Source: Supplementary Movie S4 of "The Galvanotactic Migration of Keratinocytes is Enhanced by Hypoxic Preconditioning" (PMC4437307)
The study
The authors culture primary keratinocytes from newborn BALB/c mouse skin, expose them to low oxygen before the assay (hypoxic preconditioning), apply a direct-current electric field (EF), and track how the cells migrate. They also test the role of reactive oxygen species (ROS) using the general ROS scavenger N-acetylcysteine (NAC).

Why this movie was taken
It is the monolayer wound assay. Confluent cells were scratched with a pipette tip, perpendicular to the EF. Six panels: top row normoxia, bottom row hypoxia (2% O2 for 6 h beforehand). Columns: left, no EF; middle, EF control (Con); right, EF with 2 mM NAC. The EF is 50 mV/mm, with the arrow running from + (left) to - (cathode, right), the default healing direction. Cells are at the left of each panel and the scratched area at the right. Greyscale images without a fluorescent marker; yellow lines mark wound edges. Images were acquired every 3 min; the printed clock runs from 0 to 360 min. Scale bar 50 µm.

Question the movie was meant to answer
Do oxygen preconditioning, an EF and NAC affect how the monolayer edge behaves after scratching, and if so, how?

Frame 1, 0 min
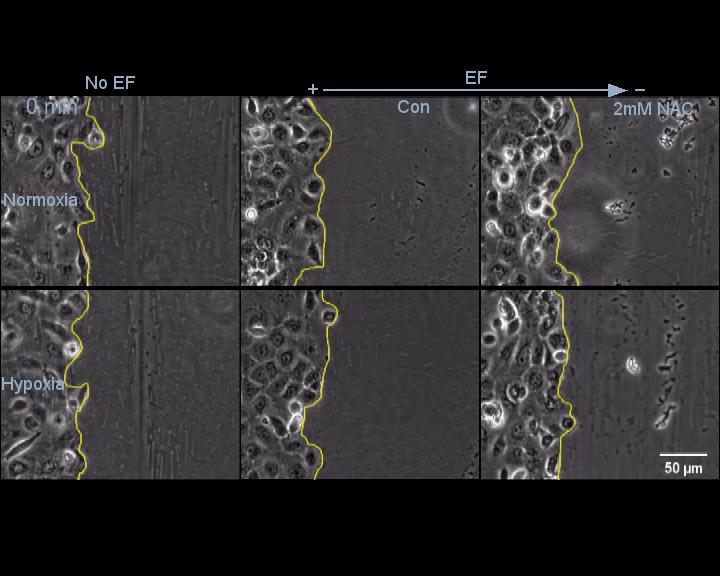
These are primary mouse keratinocytes in a confluent sheet, the cells that close a skin wound by crawling in from its margin. Scratching removes neighbours and frees one side of the edge cells; in other epithelia, these cells then extend Rac- and actin-driven lamellipodia into the gap and pull on followers through cell-cell junctions. Skin wounds also generate their own electric field, because the epidermis pumps ions to hold a voltage that short-circuits where the barrier breaks, making the wound the cathode. Keratinocytes are known to migrate cathodally, partly through EGFR and PI3K signalling. The imposed field therefore points the way the free edge already favours, at the low end of reported wound fields. The experiment asks whether prior hypoxia, which can raise mitochondrial ROS, changes that response, and whether scavenging ROS with NAC blunts it.

At 0 min no sheet has visibly begun to advance. The edge cells are packed polygons with few obvious broad lamellipodia, and the margins are jagged where the tip tore cells away. Phase-bright, rounded cells, more numerous in the NAC sheets, are probably loosely attached or injured. Hypoxia has not obviously altered the sheets' architecture, so any effect on motility has yet to appear.

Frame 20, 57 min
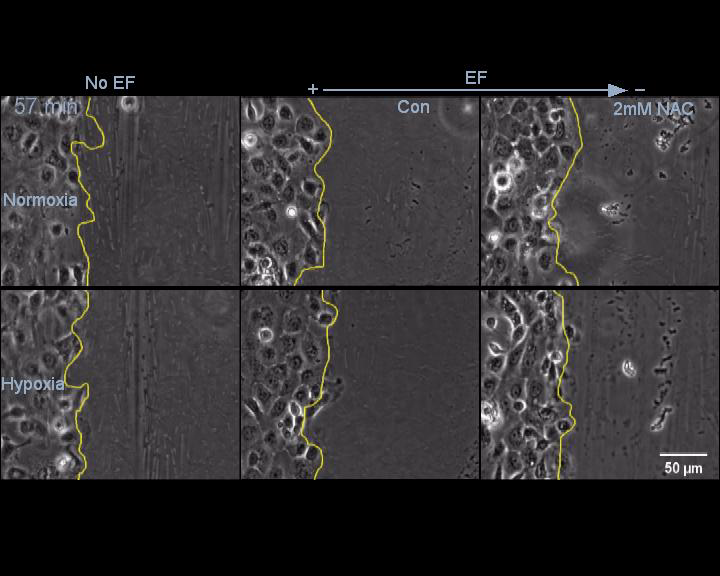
The sheets are still mostly in the lag before collective advance, but both hypoxia-preconditioned, EF-exposed sheets have begun to break it. Without NAC, cells beside the notch in the lower edge push thin, dark extensions past the yellow line, which keeps the 0 min margin as a fixed reference; they are faint by about 27-36 min and clear from 45 min. With NAC, a short-lived protrusion already crosses the hypoxic margin by about 27 min, and one upper edge cell brings its body just outside at about 51-57 min, with a lamella nearly 20 µm out. The delay fits edge cells that must first re-polarise, build actin-rich protrusions and form new adhesions. Hypoxia may prime this step, but a scavenged sheet exits just as early, so these first protrusions give no sign of ROS dependence.

The normoxic EF edge bulges past its line only slightly, the normoxic NAC edge shows brief, local lamellae, and a hypoxic edge cell without EF spreads a thin lamella, so a free edge alone can start protrusion. The no-EF normoxic edge stays put.

In that last sheet, the rounded cell at the margin leaves and moves nearly 40 µm into the scratch. It stays round, so it probably detached rather than crawled. A bright, round cell over the normoxic EF sheet similarly shifts within about 18 min, then stops, probably a loose cell resettling.

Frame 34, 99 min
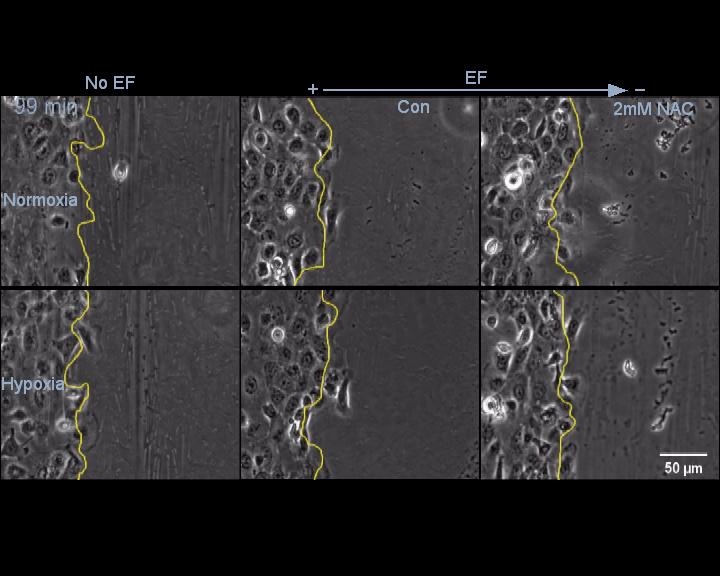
The sheets are now moving from polarising to translocating. In the hypoxia-preconditioned EF sheet, the thin extensions seen at 57 min became whole cells outside the margin by about 69-72 min. At 99 min the front cell lies roughly 25 µm past the line, broadened parallel to the margin, while most of the edge has yet to follow. In normoxic EF, one edge cell has crossed by about 15 µm, also with its front spread toward the cathode.

NAC has not abolished the response. In the hypoxic NAC sheet, the cell that left first stays close to the margin and turns parallel to it, and a second stretches about 25 µm outward by 93 min; normoxic NAC cells enter the gap from about 69 min. This weakens a simple ROS-dependent on/off switch, though speed could still depend on ROS. Without EF, the hypoxic edge widens its early lamella and sends a whole cell out of an upper margin notch by 93 min, so exit alone does not demonstrate electrotaxis; the normoxic edge stays put.

The free cell in that normoxic gap moves steadily along the scratch at about 2 µm/min, turns oval and stalls, so crawling is now as plausible as my earlier passive drift.

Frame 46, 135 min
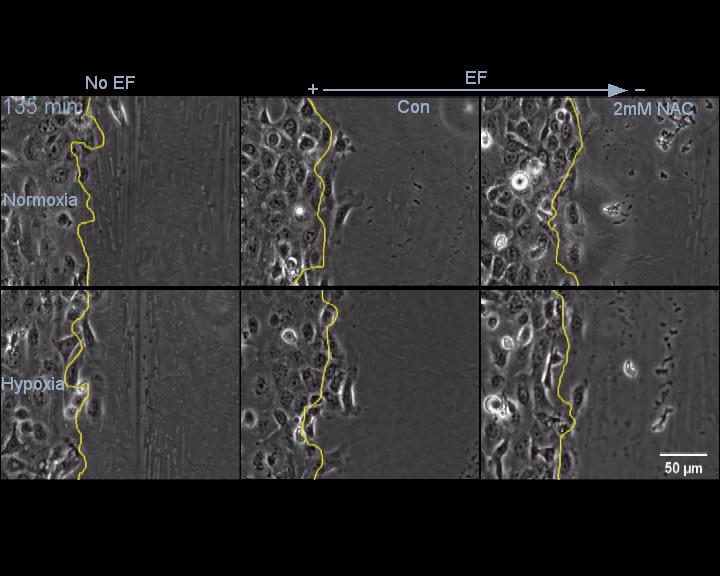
The EF-exposed edges are recruiting more cells, and the lead of the hypoxia-preconditioned sheet has narrowed. There, the front cell extends obliquely into the gap at about 105-111 min, then turns back parallel to the margin, netting only 5-10 µm while neighbours crowd out behind it and another cell begins crossing below the notch. Such protrude-and-reorient cycles suggest that adhesion and rear retraction, rather than protrusion alone, limit its progress, perhaps with junctions holding it to followers.

In normoxic EF, the earlier leader gains roughly 10 µm and a second, spiky cell exits by about 117 min. Cells in both NAC sheets also keep advancing by several micrometres, so 2 mM NAC still has not stopped exit. Without EF, hypoxic cells edge beyond the margin while the normoxic sheet remains in place.

The free cell's stall was temporary: it travels almost 60 µm along the scratch, slowing as it elongates. That favours crawling, probably guided by grooves in the substrate.

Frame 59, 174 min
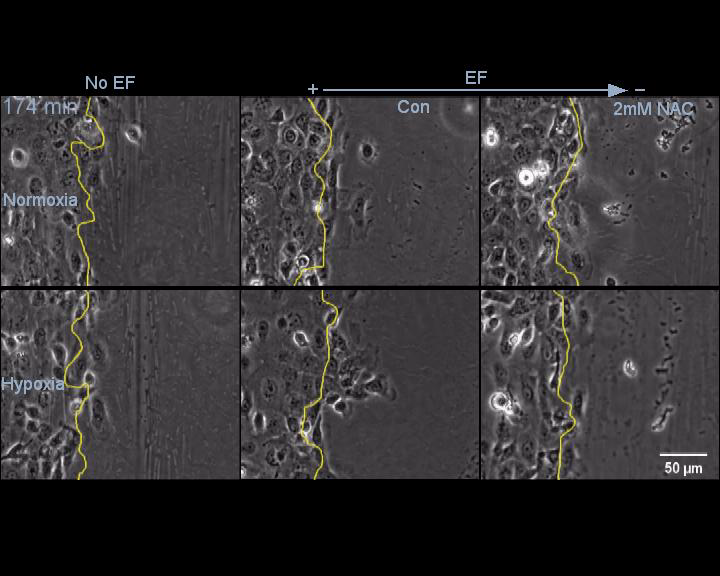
The hypoxia-preconditioned sheet in the EF has regained its lead by shifting from single-cell exit to a multicellular outgrowth. Its front cell, still lying parallel to the margin at first, reorients toward the cathode from about 147 min, spreads a broad lamella ahead and carries the tip about 30 µm onward at roughly 1 µm/min. By 174 min the tip is roughly 70 µm past the line, with several cells strung out behind it and flanking edge far less advanced. The followers may be pulled through junctions or be sensing the field themselves.

In normoxic EF, the spiky cell stretches cathodally, then by 156 min has separated and rounded up. It then barely moves, suggesting lost adhesion or possibly mitosis, though no division is seen. The other leader gains about 15-20 µm, trailing thin processes toward the sheet.

Both NAC edges gain only a few micrometres, so NAC now looks more like a brake than a block. Without EF, hypoxic cells creep outward and the normoxic edge has started to follow: cells in one margin notch spread pale lamellae from about 141 min, and a nucleus lies roughly 10-15 µm past the line by 174 min. The free cell there moves obliquely, weakening my groove-guidance idea.

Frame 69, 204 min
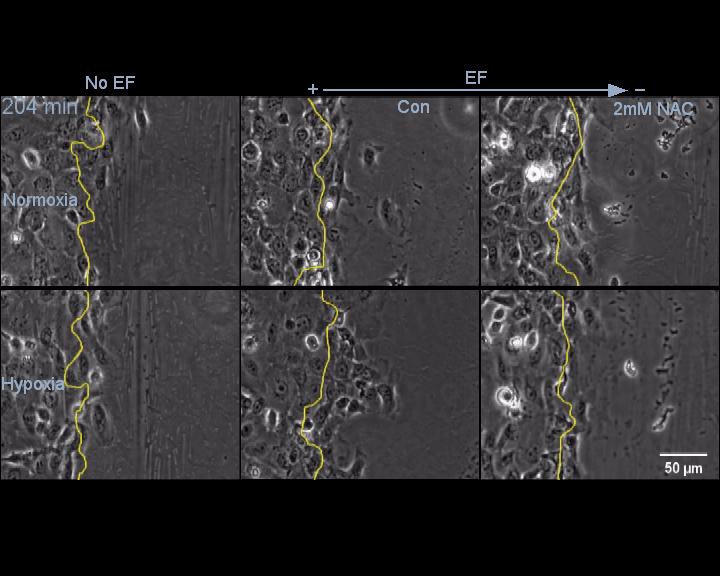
The hypoxia-preconditioned outgrowth in the EF is widening rather than lengthening. Its tip gains only a few micrometres, while cells fill in behind and above it and the margin below advances about 30 µm. Recruitment of followers therefore continues while the front stalls; perhaps cell-cell junctions restrain the tip until its neighbours catch up.

In normoxic EF, the leader has lost visible contact with the sheet and makes the largest advance among the fully visible cells. It sends lobes, then a broad lamella, toward the cathode by about 189 min. Its body follows by 195 min, giving roughly 30 µm net movement, and its front now slightly passes the hypoxic tip. The lamella on the cathodal side suggests field-biased actin assembly, with release from neighbours probably helping. Another spiky cell reaches in over the lower border of this field from about 186 min, as far out as the leader, though its origin is not visible. Hypoxia's remaining advantage is thus the number of cells advancing. The previously rounded cell puts out small processes without dividing, which favours re-adhesion over mitosis.

NAC-treated and no-EF hypoxic edges creep only slightly. The no-EF normoxic edge creeps too, with leading cells now about 20 µm past the line, while its free cell elongates along the scratch.

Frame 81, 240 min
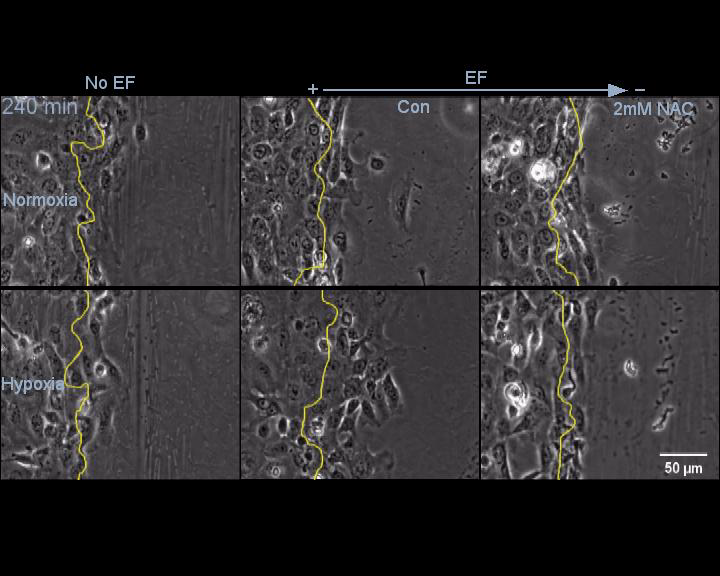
The hypoxia-preconditioned sheet in the EF is converting its compact outgrowth into a looser fan of migrating cells. Broad, thin lamellae spread from its front and upper flank by about 216 min, and crowded followers lengthen and separate toward the cathode, yet the tip gains only about 5 µm. The front is therefore protruding actively without net advance, perhaps because adhesions or remaining junctions limit body translocation.

In normoxic EF, the detached leader gains about 15 µm, slower than before. Its long axis lies across the field with the lamella on its cathodal side, an orientation many cell types adopt in electrotaxis (PMC12193095). The spiky cell at the lower field border also moves cathodally and, at about 100 µm past the old margin, is the farthest out. The formerly rounded cell becomes compact again by 228 min, so its re-adhesion was weak. The bright, round cell that had been resting on the sheet leaves after 216 min and travels over 100 µm cathodally in about 12 min, peaking near 20 µm/min, too fast for crawling; flow, possibly electroosmotic, probably carries it.

NAC-treated and no-EF hypoxic edges gain only a few micrometres, and the no-EF normoxic edge also keeps creeping.

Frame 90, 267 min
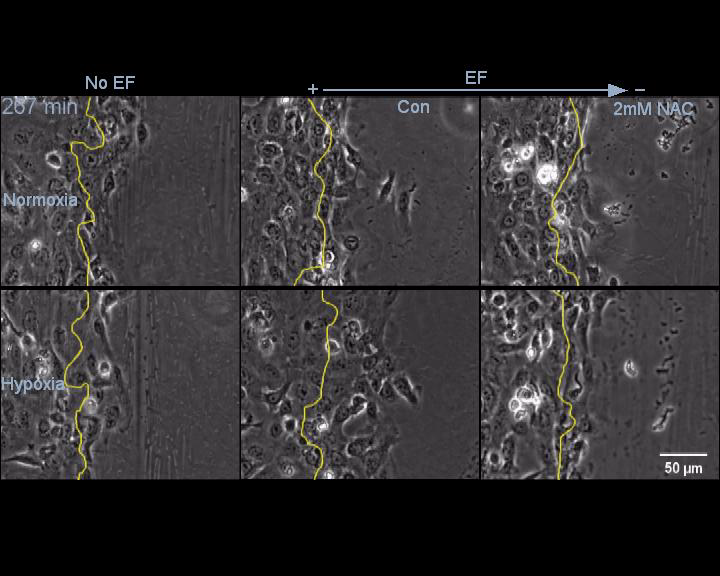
The hypoxia-preconditioned front in the EF goes from protruding in place to moving bodily. Its lead cell surges about 20 µm cathodally by about 252 min, stretches obliquely along the field, then holds. Followers behind it thin out and gaps open between them, one growing to about 25 µm across by 261 min, while cells on the lower flank spread outward. This stop-and-go fits cycles of adhesion release and rebuilding, with looser junctions probably freeing the tip.

In normoxic EF, the detached leader gains only about 3-5 µm. The formerly rounded cell travels roughly 30 µm, mostly along the scratch and still round until about 252 min, then elongates beside the leader across the field. Re-adhesion therefore now looks more durable than I judged at 240 min, but the oblique path is not simple electrotaxis. Margin cells above and below also extend or move about 10-15 µm cathodally.

With NAC, the upper hypoxic edge sends out a cathodal protrusion, and one normoxic margin cell spreads a broad, thin lamella into the gap from about 249 min, though the rest of that edge barely advances. Both no-EF edges creep by several micrometres, so active advance remains mainly with the EF-treated, NAC-free sheets.

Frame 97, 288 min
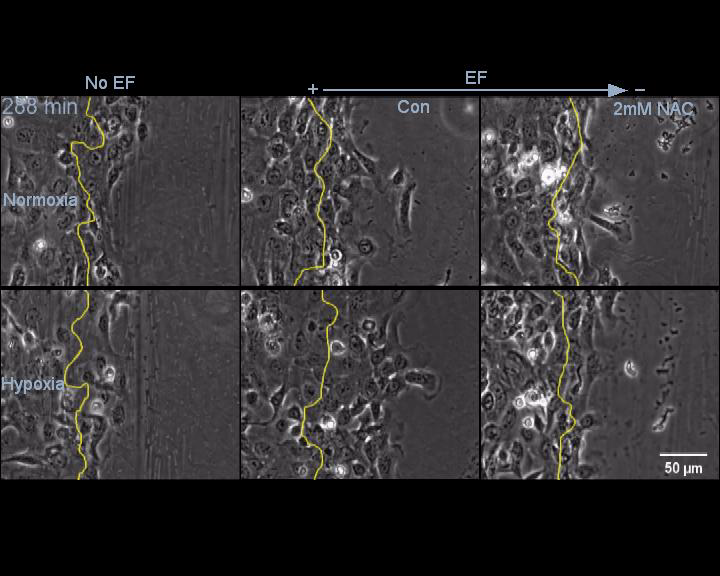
The hypoxia-preconditioned lead cell in the EF resumes bodily migration, now with its polarity aligned to the field. It swings from oblique to nearly parallel with the EF, spreads a broad front toward the cathode and gains about 15 µm, trailing a narrower rear toward the fan. Actin-driven protrusion and rear release are therefore probably coupled again.

With NAC, one normoxic margin cell breaks out behind the lamella it had already spread: within about 15 min its body stretches into a long, narrow-tailed cell, with a broad cathodal front about 40 µm ahead of its neighbours. My "brake" reading thus cannot apply to every cell; NAC may instead lower how often cells escape. The hypoxic NAC sheet's upper protrusion gains no further ground.

In normoxic EF, the detached leader lengthens across the field without advancing, while its companion shortens and moves obliquely, so adhesion remains changeable. Margin cells reach or move 15-20 µm cathodally. Both no-EF edges still only creep.

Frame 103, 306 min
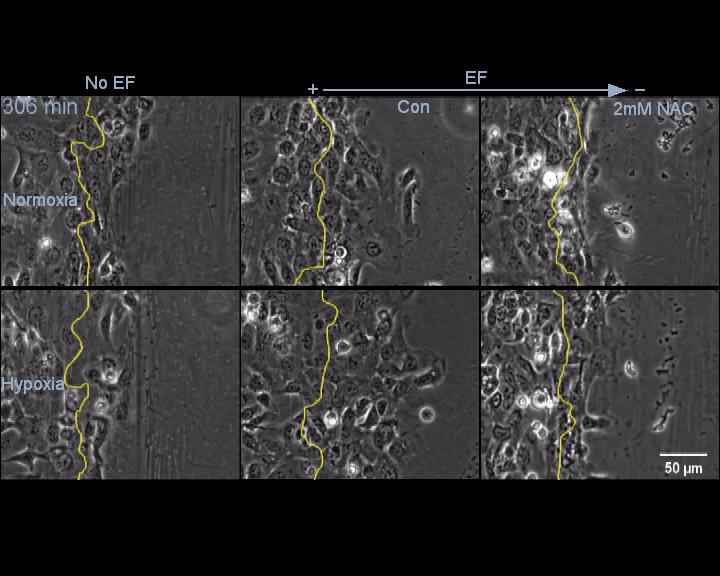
In normoxic NAC, the breakaway cell shows how strong protrusion can outrun adhesion. Still stretched at 291 min, it collapses into a bright sphere by 294 min at the site of its former front. Its rear anchorage therefore probably released while frontal adhesions held, letting actomyosin tension pull the body forward. It stays round for about 9 min, then becomes teardrop-shaped, favouring re-adhesion over mitosis. Its breakout was real but not sustained crawling. In hypoxic NAC, a lower margin cell extends roughly 15 µm cathodally, again showing that NAC does not block protrusion.

The hypoxia-preconditioned lead cell in the EF narrows and turns oblique again, gaining only about 5 µm, so its field alignment was temporary; the fan's upper flank spreads a broad lamella meanwhile. The round cell ahead appears abruptly by 294 min and stays put, so it probably settled from the medium and should not count as migration.

In normoxic EF, the companion moves about 8 µm cathodally as the leader nearly holds. The no-EF edges barely change.

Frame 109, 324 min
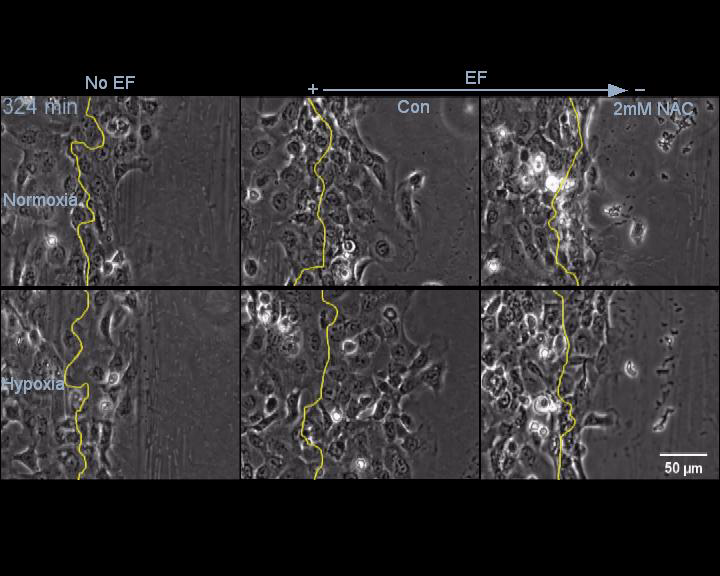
The hypoxia-preconditioned lead cell in the EF is re-polarising rather than advancing. From about 309 min it swings from oblique to across the field, becoming a triangle with a broad cathodal front and a rear still linked to stretched followers. Its front nets only about 5 µm, while the lower flank spreads thin lamellae and moves roughly 10-15 µm, so the fan is again widening behind a stalled tip. The round cell ahead shifts slightly, then vanishes by 315 min; it probably never attached firmly.

In normoxic EF, a lower margin cell advances about 10 µm behind a broad cathodal lamella, while the detached pair largely holds.

The rounded breakaway cell in normoxic NAC moves roughly 12 µm cathodally, mostly after 312 min, then elongates across the field. This supports re-adhesion and some renewed crawling despite NAC, though drift is possible. The hypoxic NAC protrusion gains several micrometres.

Without EF, a normoxic edge cell spreads a broad lamella about 20 µm into the gap, the most vigorous protrusion from that edge so far, so a free edge alone can drive strong protrusion.

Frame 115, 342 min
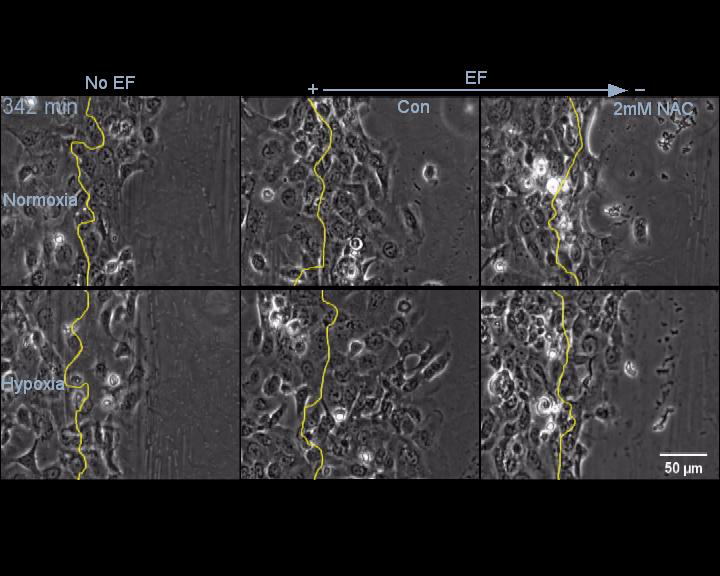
The hypoxia-preconditioned lead cell in the EF goes through another cycle of spreading and release. It stretches across the field behind a broad cathodal front until about 336 min, then abruptly withdraws its lower arm and by 342 min is a narrow spindle pointing obliquely cathodally. The tip nets only about 5-10 µm, so this is mainly repolarisation, probably driven by actomyosin contraction once lateral adhesions let go. A smooth, rounded opening appears among the followers at the same time, probably a gap as cells pull apart, though a swollen cell is possible. The lower flank keeps protruding thin lamellae.

In normoxic EF, the detached pair splits: one cell moves about 15 µm obliquely cathodally and becomes compact, while the other mostly slides along the scratch, so adhesion and direction still vary between cells.

With NAC, the hypoxic sheet's lower protrusion becomes a compact cell lying farther out, suggesting that the body followed its front, and the upper edge gains roughly 10 µm. In normoxic NAC, the breakaway cell stays elongated across the field without advancing, while a spiky margin cell extends into the gap below it. The no-EF normoxic lamella holds without clear further advance.

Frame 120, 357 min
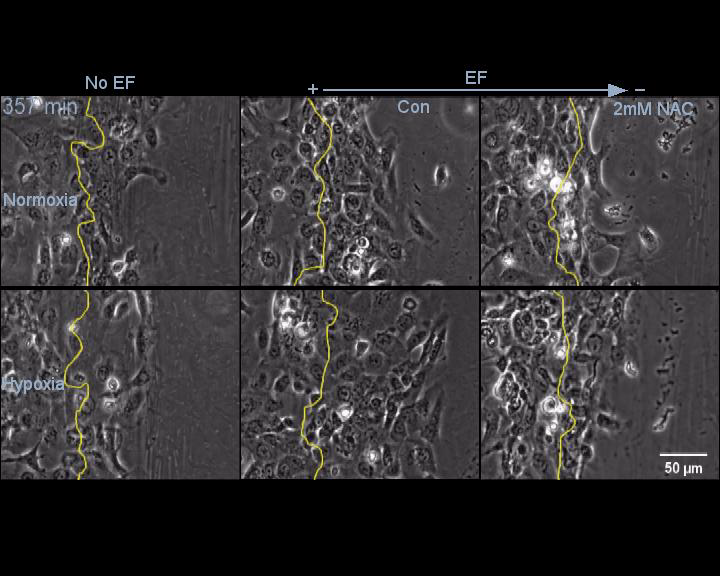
The hypoxia-preconditioned front in the EF is broadening rather than lengthening. Its spindle-shaped lead cell swings further across the field with little net tip advance, while a cell on the lower flank spreads across the field and comes nearly level with it. The opening among followers narrows to a wedge as surrounding cells reshape, favouring an intercellular gap over a swollen cell.

In normoxic EF, both detached cells shift roughly 10 µm obliquely cathodally, one staying compact. Single-cell migration therefore persists, while hypoxia's visible advantage remains the number of advancing cells.

In normoxic NAC, the breakaway cell moves another 10 µm or so obliquely cathodally, and the spiky margin cell extends about 15 µm farther, broadening its front beside a rounded opening that appears by about 348 min. NAC still leaves protrusion possible.

Without EF, the normoxic lamella becomes a long cell reaching about 15 µm farther into the gap. Its pause at 342 min was thus temporary, and a free edge alone can drive substantial outward polarity, so one cell moving cathodally is weak evidence for electrotaxis.

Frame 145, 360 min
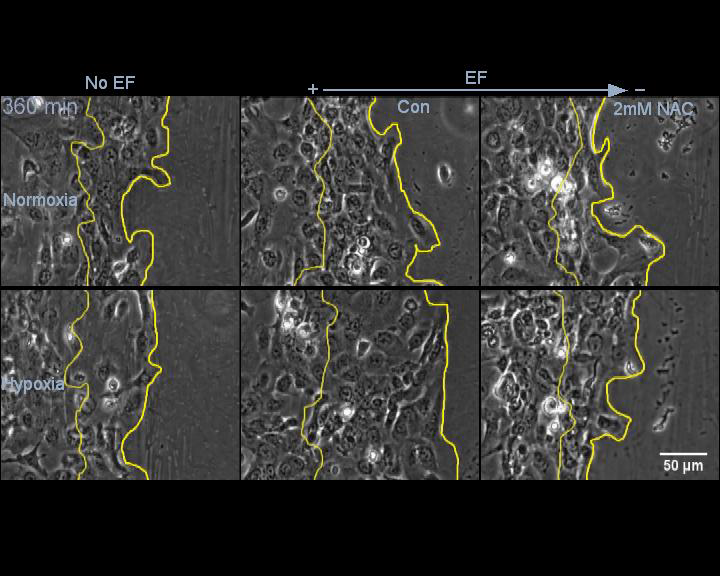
No sheet advances measurably in this last 3 min step. The final margins are now traced and the image is then held, so the stillness is not arrested migration. Measured between the two margins, the hypoxia-preconditioned sheet in the EF moved farthest, about 130 µm on average (roughly 110-150 µm) along an even front, so its advantage is coordinated advance of the whole edge, not just more escaping cells. Normoxic EF cells gained a more uneven 90 µm on average, with one detached cell beyond the trace.

Without EF the sheets gained about 65-70 µm, almost the same with and without hypoxia: slow collective creep adds up. Hypoxia therefore seems to amplify the field response more than basal healing. NAC sheets gained only about 55-60 µm, no more than without EF; in the normoxic one the escaped cell inflates the trace, and half of the edge gained less than about 45 µm. ROS probably support the EF boost, perhaps by sustaining growth-factor signalling, but without a NAC, no-EF panel, general slowing remains possible. Each condition is a single field.

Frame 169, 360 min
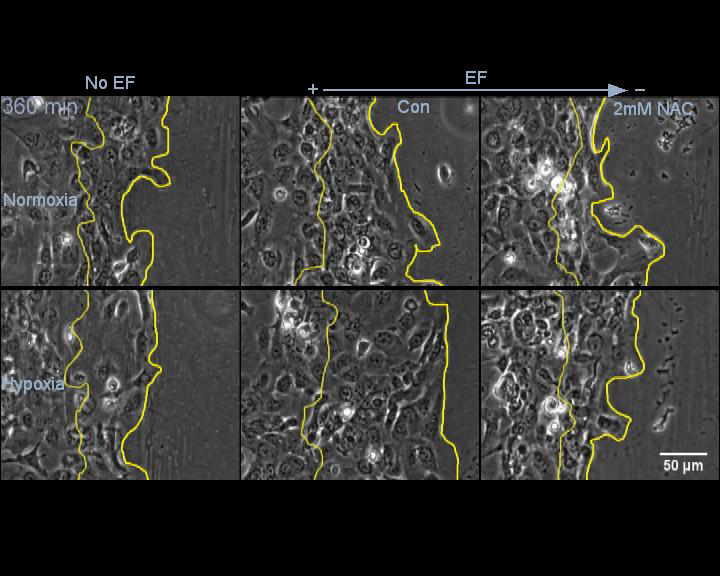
The cells have not changed: the clock stays at 360 min and every cell keeps the same shape and position, so this is the held final image and says nothing about whether migration was slowing or would have continued.

The held image does show how the ground was covered. In the hypoxia-preconditioned sheet exposed to the EF, many separate cells occupy the newly covered strip right up to a fairly straight front, so followers moved in along with the leaders. Division is unlikely to supply that many cells within 6 h, though proliferation was not measured here. Without EF, the hypoxic sheet's strip looks sparser, with broad, flat cells, so spreading probably contributed more to its advance. The NAC fronts are irregular, with outward lobes beside lagging stretches. That fits weaker coordination when ROS are scavenged, but a single field, and no NAC panel without EF, cannot separate this from general slowing.

